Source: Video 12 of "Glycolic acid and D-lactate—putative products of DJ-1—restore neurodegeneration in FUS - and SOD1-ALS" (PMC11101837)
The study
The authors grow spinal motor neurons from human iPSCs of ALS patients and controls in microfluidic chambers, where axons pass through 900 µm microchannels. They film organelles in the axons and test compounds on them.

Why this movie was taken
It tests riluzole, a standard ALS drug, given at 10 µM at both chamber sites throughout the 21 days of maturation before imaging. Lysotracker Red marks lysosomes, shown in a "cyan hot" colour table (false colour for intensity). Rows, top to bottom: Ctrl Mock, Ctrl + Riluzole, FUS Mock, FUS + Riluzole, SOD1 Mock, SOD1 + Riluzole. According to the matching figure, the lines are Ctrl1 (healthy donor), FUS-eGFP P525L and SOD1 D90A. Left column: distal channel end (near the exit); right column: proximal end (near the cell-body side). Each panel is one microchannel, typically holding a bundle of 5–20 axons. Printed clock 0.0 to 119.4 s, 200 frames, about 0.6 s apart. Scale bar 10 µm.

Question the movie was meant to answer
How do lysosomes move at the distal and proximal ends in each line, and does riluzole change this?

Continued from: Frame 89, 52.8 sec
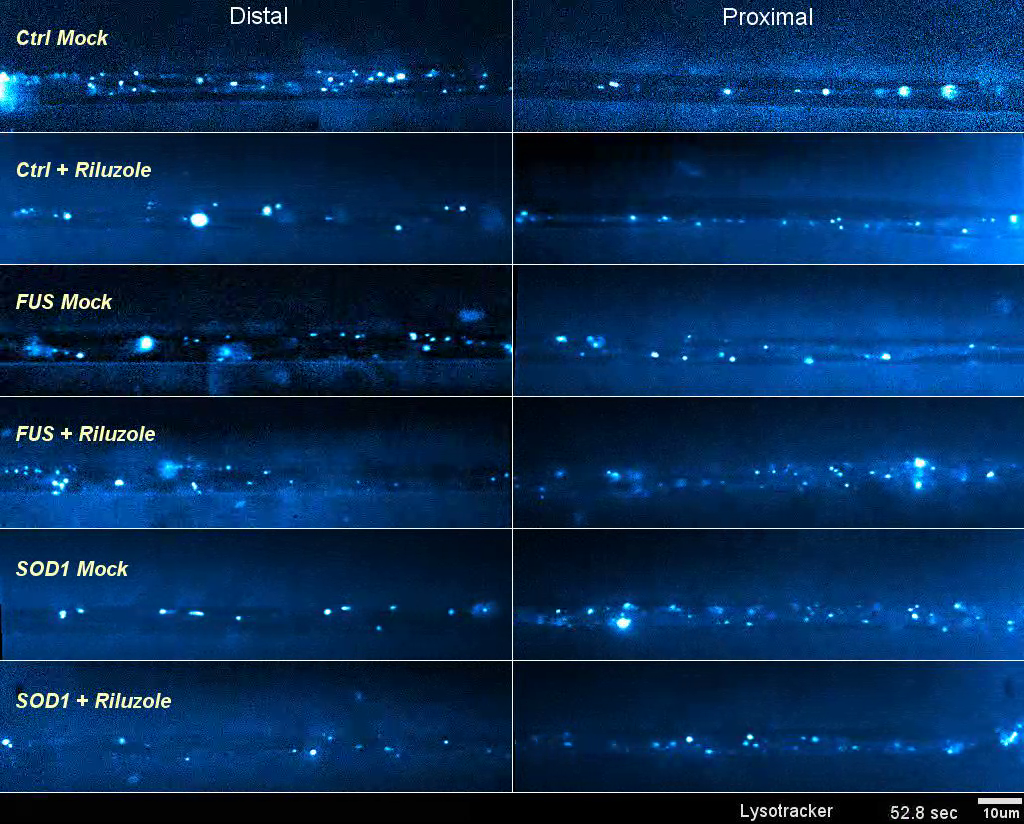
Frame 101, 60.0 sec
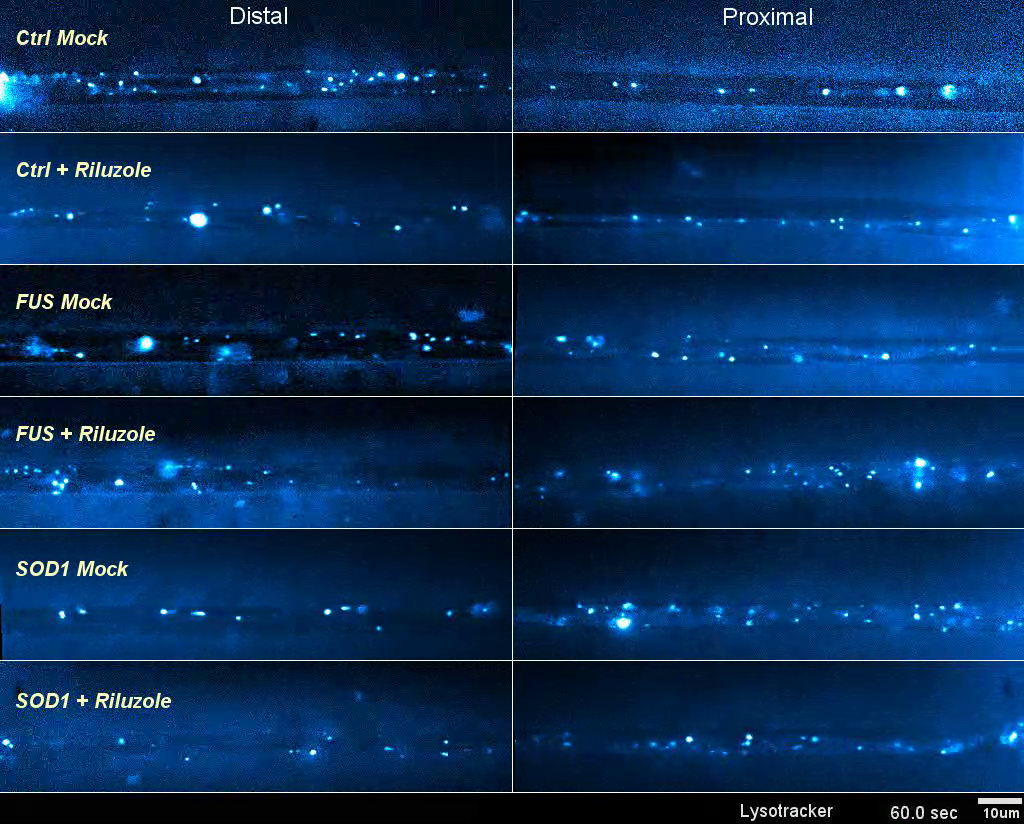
Long-range transport continues in several channels at once, while FUS distal lysosomes stay nearly still with or without riluzole. In treated SOD1 distal axons, the somaward runner regains its speed beyond the cluster and covers about 18 µm at 2.6 µm/s, so its earlier slowing was local and temporary. In proximal untreated controls, the small runner travels about 10 µm further outward at roughly 1.5 µm/s, still probably by kinesin if the panels follow the channel layout. The overlapping lysosomes ahead of it separate without clear fusion, one lying about 4 µm somaward and another continuing well outward.

In proximal untreated FUS axons, the larger follower stays parked and the leading runner slows to about 0.3 µm/s and blurs, probably leaving the focal plane. Two others enter from the soma side and advance 5-9 µm outward. Untreated SOD1 distal axons bring one lysosome about 7 µm outward to a resting pair, and untreated control distal axons carry one about 8 µm outward onto a resting one.

Treated proximal controls move one lysosome about 5 µm somaward, and treated proximal FUS axons shift one nearly 4 µm outward. The drug thus leaves movement in both directions possible, still without visible distal FUS rescue.

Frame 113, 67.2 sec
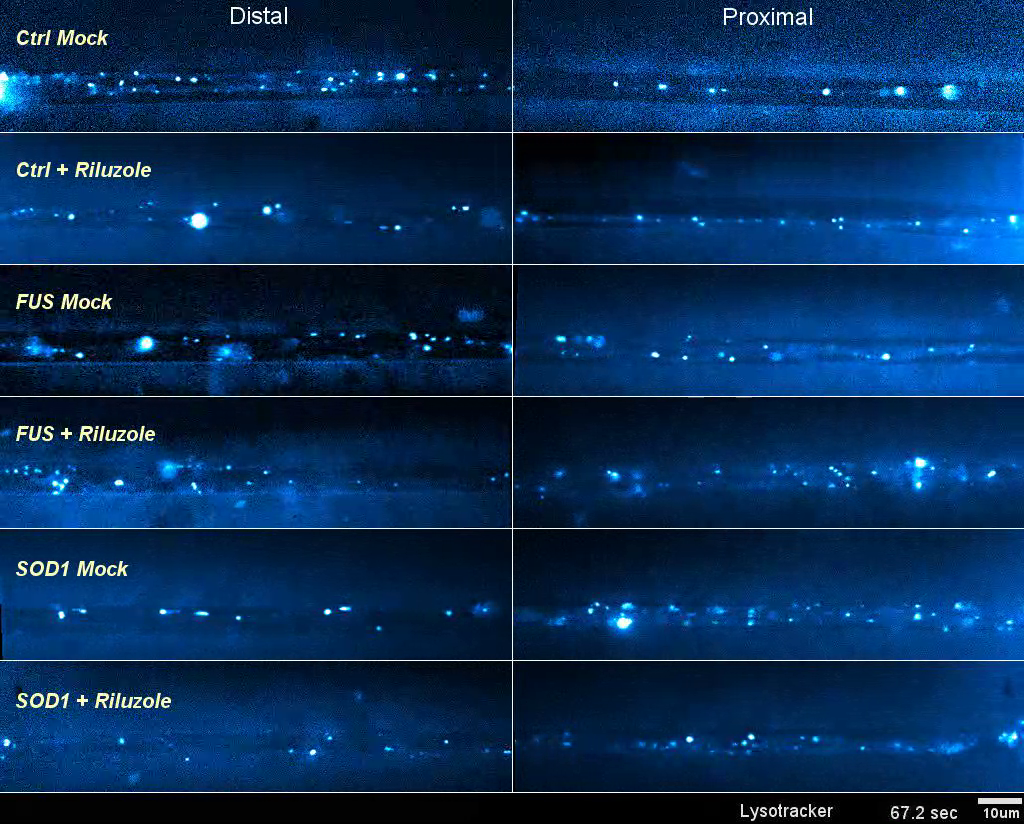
Lysosomes in the same stretch of axon bundle keep moving in opposite directions. In proximal untreated controls, one travels about 6.5 µm somaward while another covers a similar distance outward, each near 0.9 µm/s. If the panels follow the channel layout, dynein and kinesin are respectively the likely drivers. In distal untreated controls, the lysosome that had run onto a resting one leaves it by about 4 µm, so the overlap was passage, not fusion.

Proximal untreated FUS axons carry three lysosomes about 5 µm outward, one of them the long runner, now blurred and probably out of focus. Distal organelles in untreated and treated FUS axons remain nearly still. Untreated SOD1 distal axons bring one lysosome about 3.5 µm outward until it overlaps a resting one, while a dim one enters at the channel exit and moves about 13 µm somaward.

Riluzole-treated control distal axons carry a dim lysosome about 6 µm somaward to a brighter one. In treated SOD1 distal axons, the long runner covers a last 15 µm at about 2 µm/s and leaves the field, having crossed nearly 110 µm in 50 s. Chronic riluzole clearly permits highly processive runs, without visible rescue of distal FUS.

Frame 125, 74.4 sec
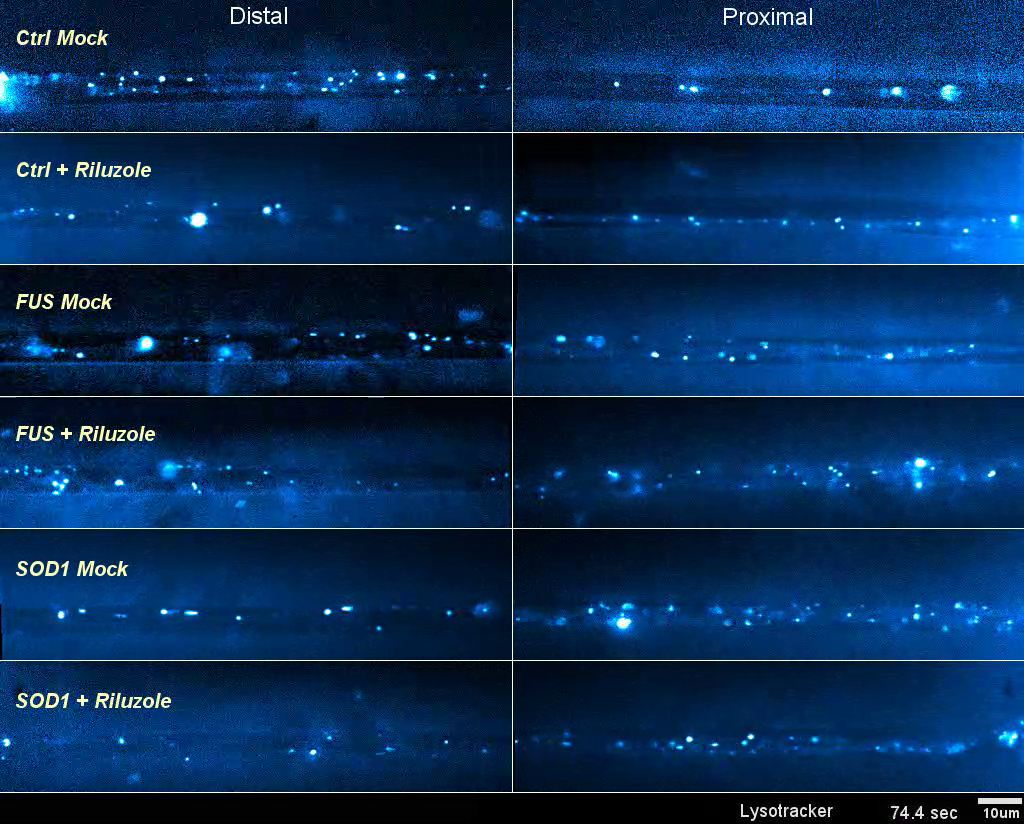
Opposing motors bring two lysosomes toward each other in proximal untreated control axons. One runs about 4.5 µm somaward at over 1 µm/s in the first half of the interval, then stops, while the other moves about 4 µm outward more slowly throughout. They end about 2.5 µm apart, without fusion, and a smaller runner catches up behind the second after about 7 µm. If the panels follow the channel layout, dynein and kinesin respectively are the likely drivers.

Proximal untreated FUS axons carry their long outward runner about 5.5 µm at a steady 0.8 µm/s between resting neighbours. It was compact when it entered this stretch and its pace is unchanged, so its diffuse look probably reflects a track out of the focal plane rather than swelling. Distal FUS lysosomes stay nearly still with or without riluzole, keeping the contrast local.

In riluzole-treated control distal axons, the dim lysosome that reached a brighter one appears to emerge about 2 µm beyond it somaward, suggesting passage. Untreated SOD1 distal axons move a stretched lysosome about 2.5 µm outward, and their dim fast one continues somaward. In treated SOD1 distal axons, a dim lysosome probably runs about 10 µm outward.

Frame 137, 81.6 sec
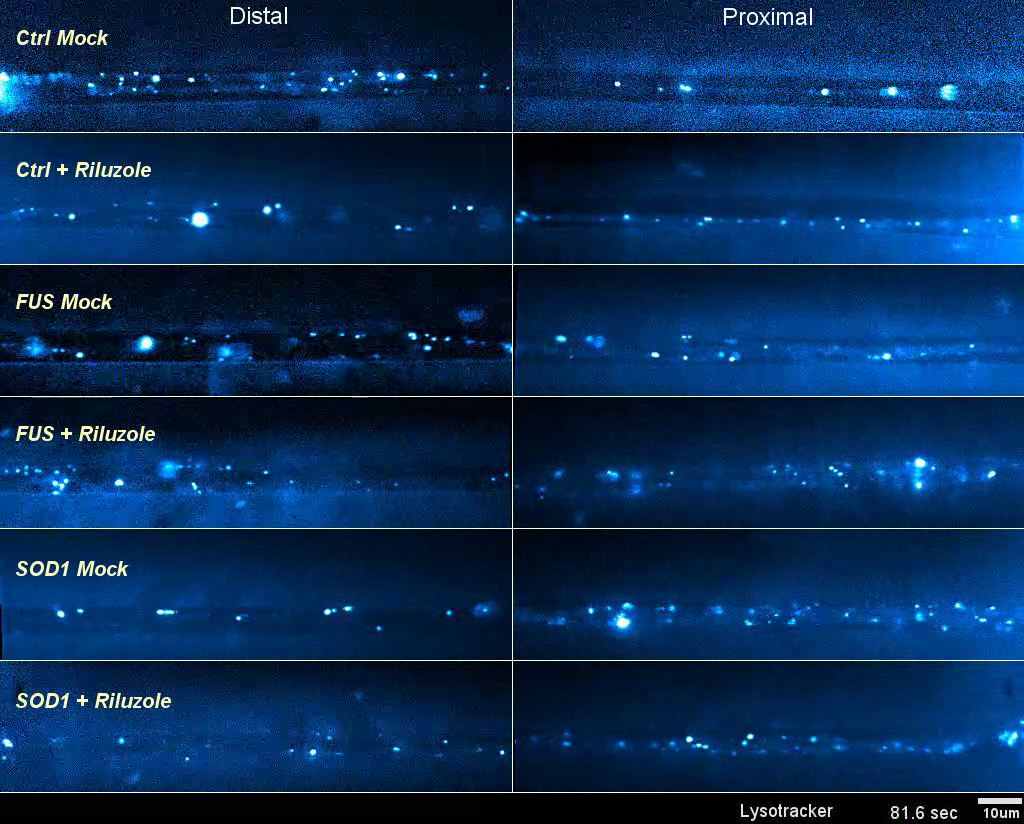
Untreated FUS axons now show a clear long somaward run, so both directions of transport operate proximally. One lysosome travels about 11 µm, mostly at 1.5-2 µm/s, and nearly reaches a resting neighbour. Dynein is the likely driver if the panels follow the channel layout. The blurred outward runner comes the other way, gaining about 5 µm until it overlaps a still lysosome, and a dim organelle appears to pass a bright one outward. Distal FUS organelles remain nearly still with or without riluzole, so neither motor seems globally disabled by the mutation.

Untreated SOD1 distal axons carry a dim lysosome somaward past resting ones at roughly 4 µm/s, among the fastest movement seen, while the stretched lysosome shifts about 4-5 µm outward onto a resting one. In proximal untreated controls, the lysosomes that met overlap, then one emerges about 5 µm outward, which suggests passage rather than fusion, though identities blur during contact.

Riluzole-treated proximal controls carry one lysosome about 5 µm somaward from its neighbour, another about 3.5 µm the same way, and a third about 2 µm outward. Riluzole thus still shows neither a block nor distal FUS rescue.

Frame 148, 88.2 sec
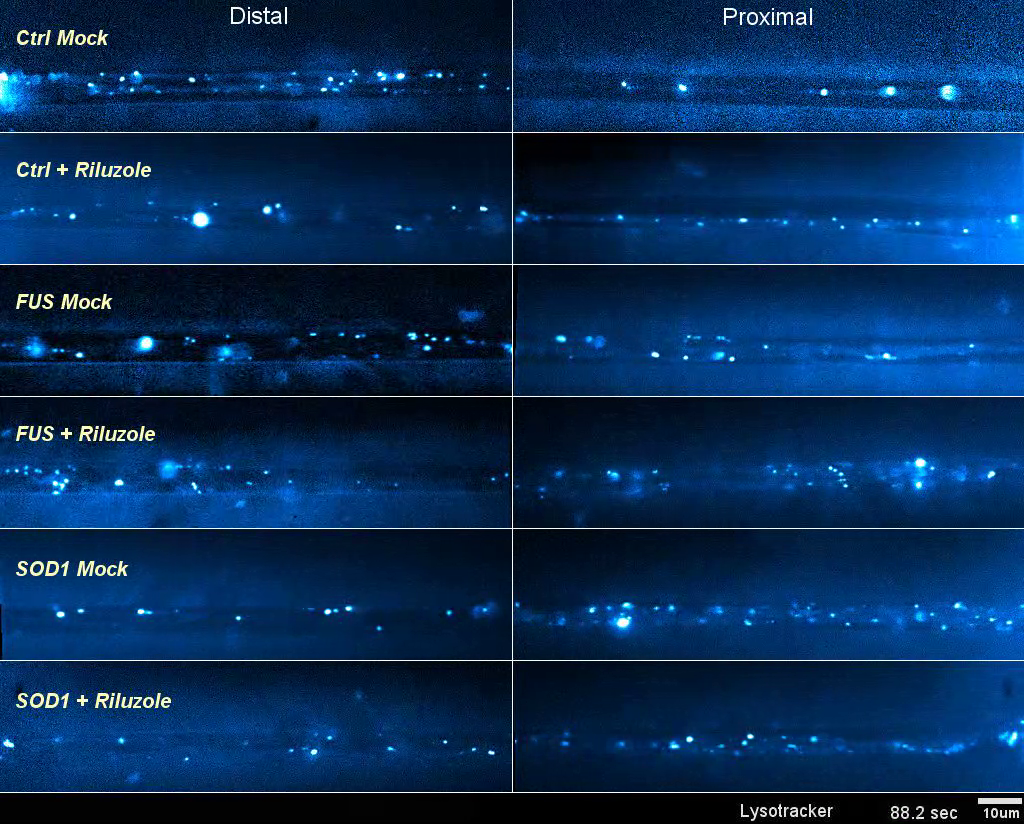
Riluzole-treated proximal control axons now support a clear sustained run: one lysosome moves about 8 µm somaward at a steady 1.3 µm/s, passing dimmer organelles. If the panels follow the channel layout, dynein is the likely driver, so chronic riluzole leaves its processive movement possible.

In proximal untreated FUS axons, two lysosomes on neighbouring tracks pass each other. The somaward one leaves the resting neighbour it had reached and gains about 7 µm, while another moves outward through the same gap, so the bundle carries two-way traffic without either stopping. The blurred long runner creeps outward by about 3 µm beside a resting lysosome. Distal FUS lysosomes remain nearly still with or without riluzole, again without visible rescue.

Untreated SOD1 distal axons move a stretched lysosome about 4.5 µm outward at roughly 0.7 µm/s, leaving the site where it had overlapped another, while the dim somaward lysosome continues at about 4 µm/s beyond the resting pair's outer member. In untreated controls, the proximal lysosome that emerged earlier continues 7-8 µm outward to meet another, and a distal one shifts 4-5 µm outward. Treated control distal axons carry one about 3 µm somaward. Treated proximal SOD1 axons, though crowded, move one lysosome about 10 µm outward.

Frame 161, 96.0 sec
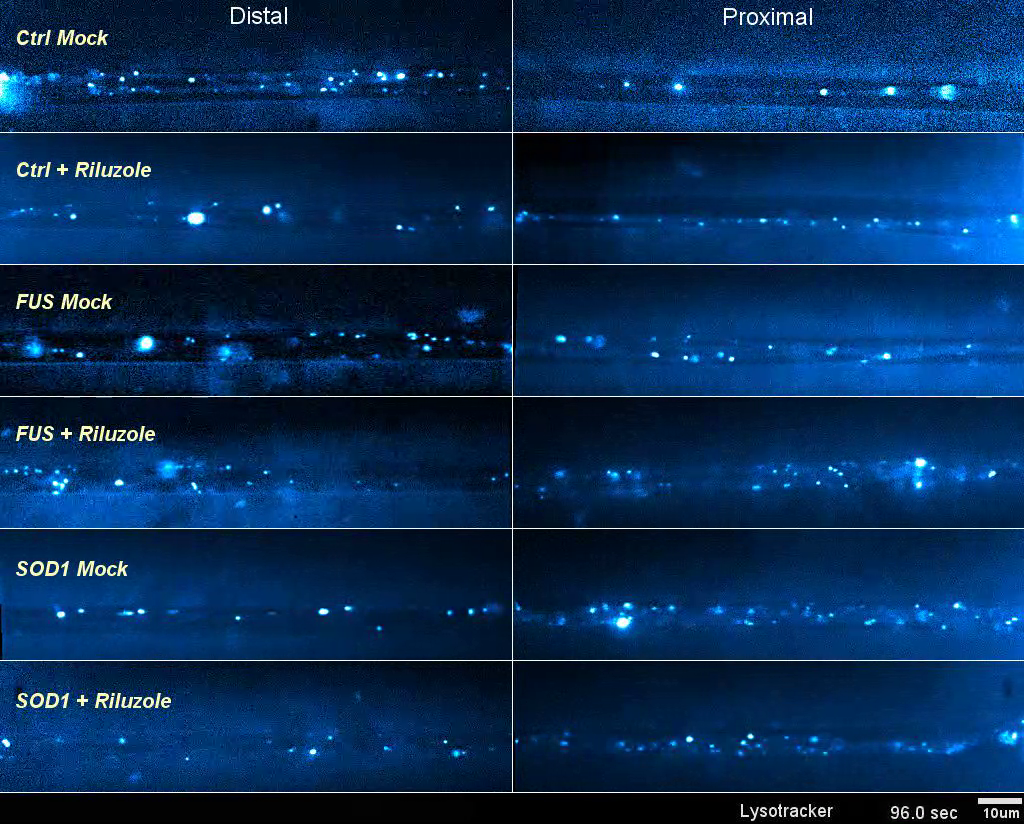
Dynein and kinesin both drive long runs in proximal untreated FUS axons. The somaward lysosome accelerates and covers about 17 µm at over 2 µm/s, probably by dynein if the panels follow the channel layout. In the same seconds, organelles that had been approaching from the soma side pass the bright parked lysosome outward, one covering about 9 µm at 1.7 µm/s, and the blurred long runner adds about 7 µm. The parked lysosome is thus an obstacle they pass, not their source.

Riluzole-treated axons are as active. SOD1 distal axons show a clear outward run of about 8 µm at roughly 1 µm/s, somewhat faster early on, ending beside or overlapping another lysosome. Treated proximal FUS axons carry one about 9 µm outward, while one beside the short string shifts about 2-3 µm somaward. In treated control distal axons, the largest body moves about 1 µm outward and changes from round to oval along the axon; motors may be deforming it, or packed organelles may be separating.

Proximal untreated controls mostly rest, apart from the small runner's further 5 µm. Distal FUS lysosomes still scarcely move with or without riluzole, so no local rescue is visible.

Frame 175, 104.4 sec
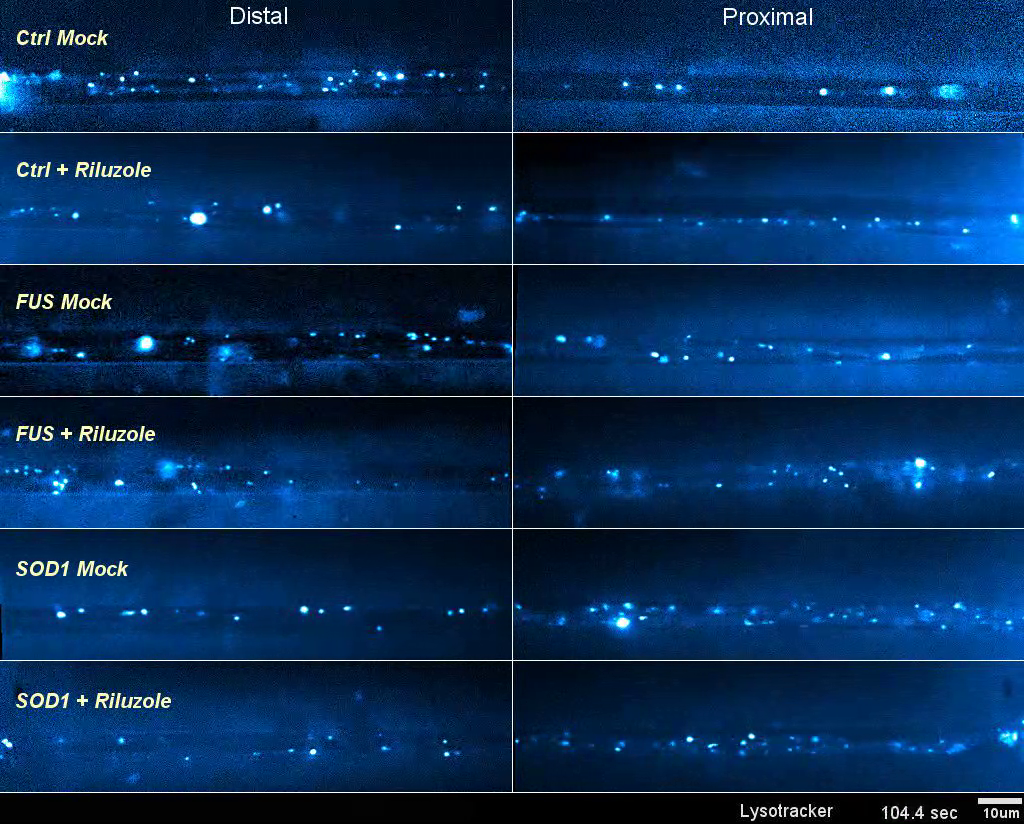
Proximal untreated FUS axons send several organelles outward at once, even as their distal lysosomes stay nearly still with or without riluzole. The blurred long runner moves about 7 µm at a steady 0.9 µm/s past a small resting lysosome, and a dim one covers about 6 µm. If the panels follow the channel layout, kinesin is the likely driver. Obstacles alone are thus a poor explanation for the distal stillness.

Riluzole-treated axons sustain runs of similar length. Proximal FUS axons carry one lysosome a further 8 µm outward at 1 µm/s, SOD1 distal axons one about 9 µm outward, and control distal axons a dim one several micrometres somaward, while treated proximal controls make only short moves.

In proximal untreated controls, one bright spot resolves into two lysosomes, one moving gradually about 4.5 µm outward. Nearby, the largest body, compact until about 96 s, spreads from about 3 to over 4 µm along the axon and loses peak brightness while its neighbours stay sharp. Probably a packed cluster is being drawn apart, though a local focus change could contribute. Untreated SOD1 distal axons advance their brighter organelle about 4 µm, leaving a dimmer one behind. These look like overlapping organelles parting, though fission cannot be excluded.

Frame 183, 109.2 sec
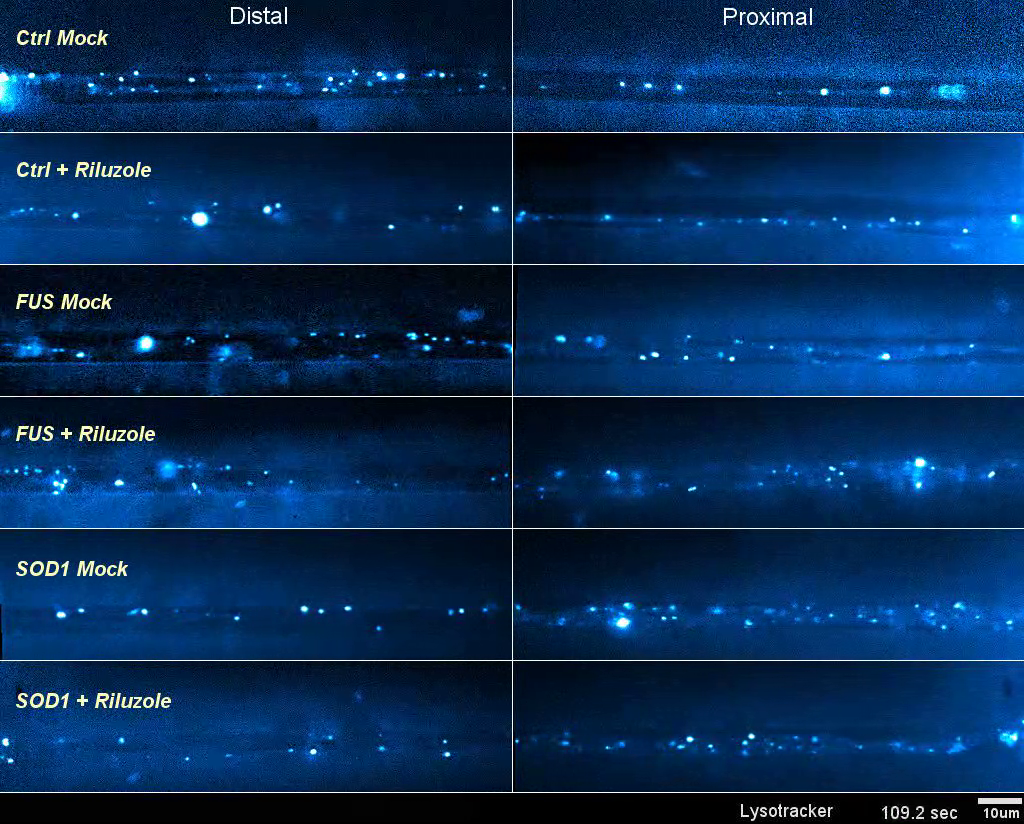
Chronic riluzole still permits sustained transport in mutant axons. In treated proximal FUS axons, the outward runner covers nearly 6 µm more at a steady 1.2 µm/s, looking stretched at the end, while most neighbours rest. In treated SOD1 distal axons, another goes about 6 µm outward at a similar speed. Kinesin is the likely driver of both if the panels follow the channel layout. Distal FUS lysosomes remain nearly still with or without the drug, so the contrast between ends persists under treatment too.

In untreated proximal FUS axons, the long outward runner, compact again, overlaps a resting lysosome and then parts from it, ending about 3 µm beyond. Recovering its sharp outline supports a change of depth rather than of size. Untreated proximal controls resume outward movement, one lysosome by about 2 µm and a dim one by about 2 µm, while the spread large body lengthens further along the axon, to about 5 µm.

In treated controls, a proximal lysosome moves about 3 µm somaward and a distal one nearly 2 µm outward. The largest distal body, oval before, looks briefly rounder at the end of the interval, suggesting transient deformation or re-overlap rather than lasting separation.

